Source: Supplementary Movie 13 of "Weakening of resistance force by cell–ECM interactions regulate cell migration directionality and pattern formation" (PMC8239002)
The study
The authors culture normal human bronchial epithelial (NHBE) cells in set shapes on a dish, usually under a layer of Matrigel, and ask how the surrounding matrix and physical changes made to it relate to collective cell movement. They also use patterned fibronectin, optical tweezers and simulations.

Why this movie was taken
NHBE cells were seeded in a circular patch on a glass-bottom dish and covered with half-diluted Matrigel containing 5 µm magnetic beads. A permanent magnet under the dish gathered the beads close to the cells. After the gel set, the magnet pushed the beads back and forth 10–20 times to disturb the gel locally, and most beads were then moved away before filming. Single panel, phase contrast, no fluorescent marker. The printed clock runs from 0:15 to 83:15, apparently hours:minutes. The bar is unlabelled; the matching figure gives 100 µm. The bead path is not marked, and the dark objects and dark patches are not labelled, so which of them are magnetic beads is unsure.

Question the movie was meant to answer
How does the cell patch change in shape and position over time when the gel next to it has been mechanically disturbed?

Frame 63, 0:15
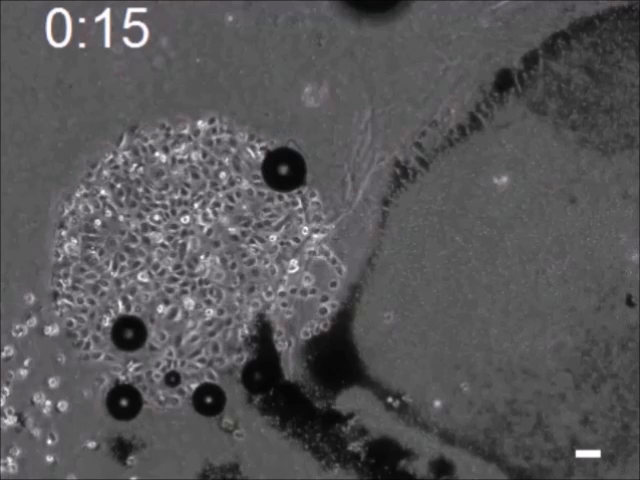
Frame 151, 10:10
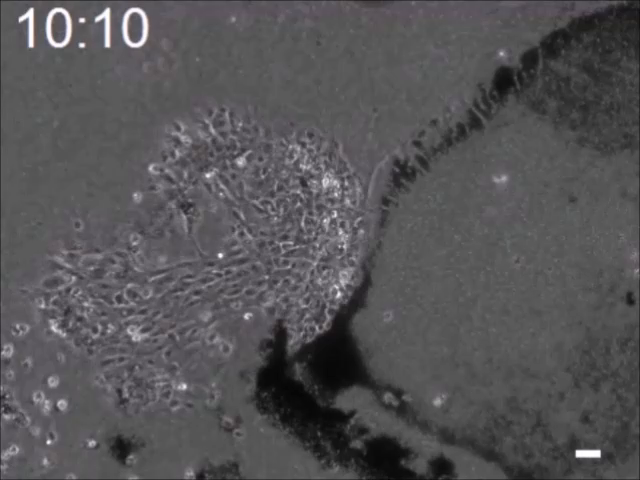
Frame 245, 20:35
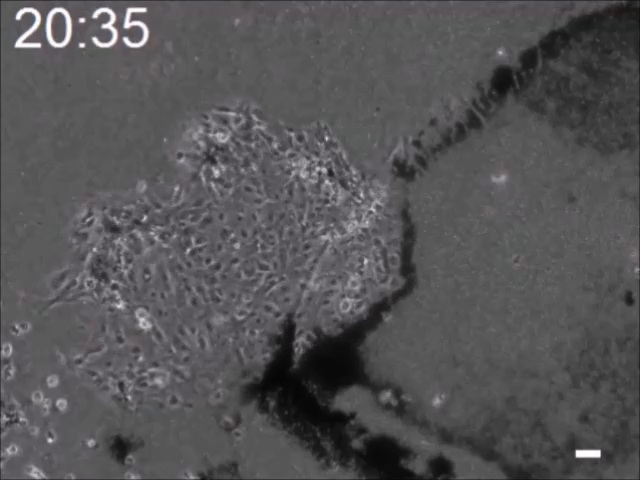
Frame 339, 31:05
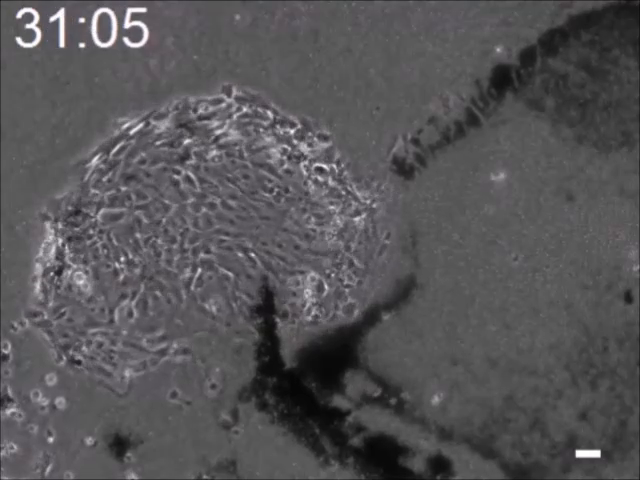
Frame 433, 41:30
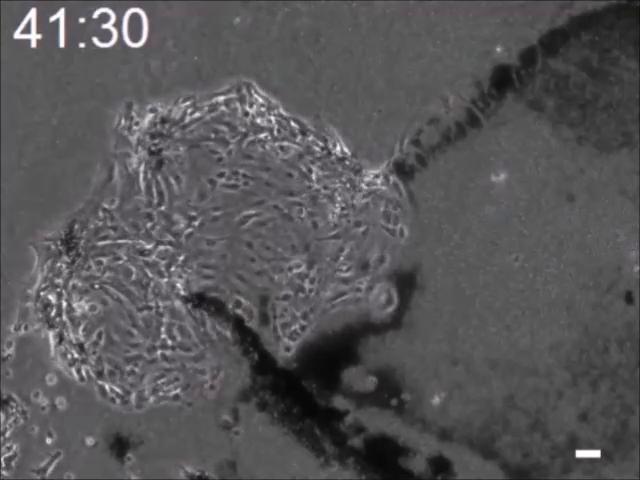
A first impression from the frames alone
The sheet keeps refilling roughly its original seeded footprint and gains lasting new ground mainly at one corner. Seen: the rear flank empties by about 10 h. By 26-31 h it has refilled to a smooth arc close to the outline of the 0:15 disc, within roughly 100 µm by eye. After later cave-ins and refills, the rear and intact-gel margins again end only about 100 µm or so beyond that outline, while the disturbed-side corner gains several hundred µm. Inference: Matrigel that set over the disc may act like a mould. Cells could then move freely inside the footprint, but outside it they would have to pry gel from glass. Bead dragging may have opened that gel-glass interface locally, giving a place to advance without any guidance by fibre alignment or softness. A footprint of cell-deposited matrix on the glass would look similar. The notes discuss guidance and ratcheting but not confinement by the gel-glass seal.

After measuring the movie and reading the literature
Gel-covered cell patch refills its seeded shape
Under a gel cover, one patch of airway cells emptied part of its original outline and then refilled it, moving back into ground it had occupied before much more readily than into new ground; the authors already report this recovery of shape in the same paper.

One patch of bronchial epithelial cells under Matrigel first vacated part of its own outline. Away from the beads, coverage of the seeded wedge fell to 54% at 10 h and returned to 99% at 31 h, ending a median 43 µm beyond the starting disc. Two later cave-ins also refilled, to 95% and 99%. Toward the beads the margin reached a median 539 µm beyond the disc by 82 h. Drift was small and corrected.

Does the old outline matter? I measured how often empty ground beside the sheet is taken within 2.7 h. On the intact side this falls from 0.57 inside the disc to 0.29 just outside and 0.05 beyond 200 µm; it is lower outside in 10 of 10 sectors. The undisturbed gel-covered disc of Movie 5 shows the same in 8 of 8 sectors during the first day. The one uncovered sheet, Movie 4, takes about 0.9 everywhere and never caves in.

The outline is not a fixed wall. Its outermost position creeps from 55 to 138 µm. Among pixels empty for at least 10 h, those visited before refill at 0.35 and new ones at 0.09, at the same distance from the disc. The territory is thus easy to reuse and slow to extend. Loosened gel and deposited fibronectin would both give this; neither was imaged in this movie.

Three measurements narrow the finding. Movie 5 loses its boundary after 45 h. Without beads it still reaches 666 µm beyond its disc in places at 70 h, so a long local gain does not by itself show an effect of the beads. The disturbed side also showed no entry beyond 300 µm in the first 25 h. The case for bead guidance rests mainly on the authors' five patches, of which one or two also spread well away from the path.

The paper already reports the core result: cells return to the original geometry 'as if they had a memory', with collapse and recovery in Supplementary Fig. 1. Fig. 6 and Supplementary Fig. 4 plot this very patch against its initial disc. Footprint-guided return to visited ground is also known in MDCK cells (PMC8257581).

The remaining idea, that the seal between gel and glass is the barrier, is untested. A bead rim is displaced outward by about 95-165 µm in 20 h, which fits loose material, but there is no depth information and softer gel would look alike. The finding is real, ordinary for this system, and already in the source paper.

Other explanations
1. Fibronectin footprint on the dish alone: about 25%. For: Fig. 1b and 1e; faster return to visited ground. Against: uncovered sheets cross their outline at once (Movie 4, 1 of 1), and the authors note bead-treated ground had no fibronectin at first yet was entered.
2. Gel-glass seal opened by beads (the reader's version): about 20%. For: cells lie between glass and gel (Fig. 2g); the thin bead rim shifted outward by about 24-47 px at three of the four rows and 10 px at the other in the first 20 h (x 383 to 406, 382 to 409, 374 to 407, 372 to 411, i.e. 23-39 px, about 95-165 µm), as loose material would. Against: no gap seen; softer gel predicts the same outlines; the far disturbed zone was not entered in the first 25 h.
3. Random cave-in and slow growth unrelated to the old outline: below 5%; it predicts equal colonisation in and out, not 10 of 10 sectors lower outside.
4. Drift, flicker or segmentation: below 3%; drift corrected, and the visited/new contrast survives the 10 h flicker filter.
5. Corner gain is an ordinary late lobe or a response to beads or debris, not to altered gel: about 35%. For: Movie 5 reaches +666 µm at 70 h without beads. Against: five-patch directional bias in Fig. 6d.
Items overlap, so the figures do not sum to 100.

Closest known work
PMC8239002 (source; text read to the directionality methods): same cells, gel, shape recovery, confinement and bead-side escape. Left over: only the measured step at the outline, the creep, and the visited/new contrast, which support its account.
PMC8257581 (opened, passages): MDCK cells leave footprints, move freely in visited ground, reverse at its edge and extend it bit by bit. Same: preference for visited ground and slow extension. Differs: no gel cover; mostly single cells on patterned lines.
PMC3338483 (opened, passages): Matrigel acts stiffer near glass and alters tumour cell migration. Differs: single embedded cells, no sheet, no debonding.
PMC4149355 (abstract only): collagen overlay makes MDCK sheets fold inward and form lumens. Differs: no refill of a seeded shape.
Two searches for gel-glass debonding under moving cells found nothing relevant.

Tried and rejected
First segmentation joined the sheet to the bead streak and picture border; replaced in a check.
Movie 6 triangle: hand-drawn outline sat inside the true edge and debris joined the mask, so its numbers were dropped and it is used by eye.
A strictly fixed mould: rejected by the creep and by the visited/new contrast.
Margin flicker as the cause of that contrast: tested with 3, 6 and 10 h emptiness filters; contrast remained.
'No boundary at all on the disturbed side': rejected after splitting by time.
Pooling all of Movie 5 hid the early boundary and its late loss.
Bead rim after 20 h: darkest-pixel trace unreliable as the rim fades; not used.
An earlier draft gave the rim shift as up to 195 µm; recomputed from a check it is about 95-165 µm.

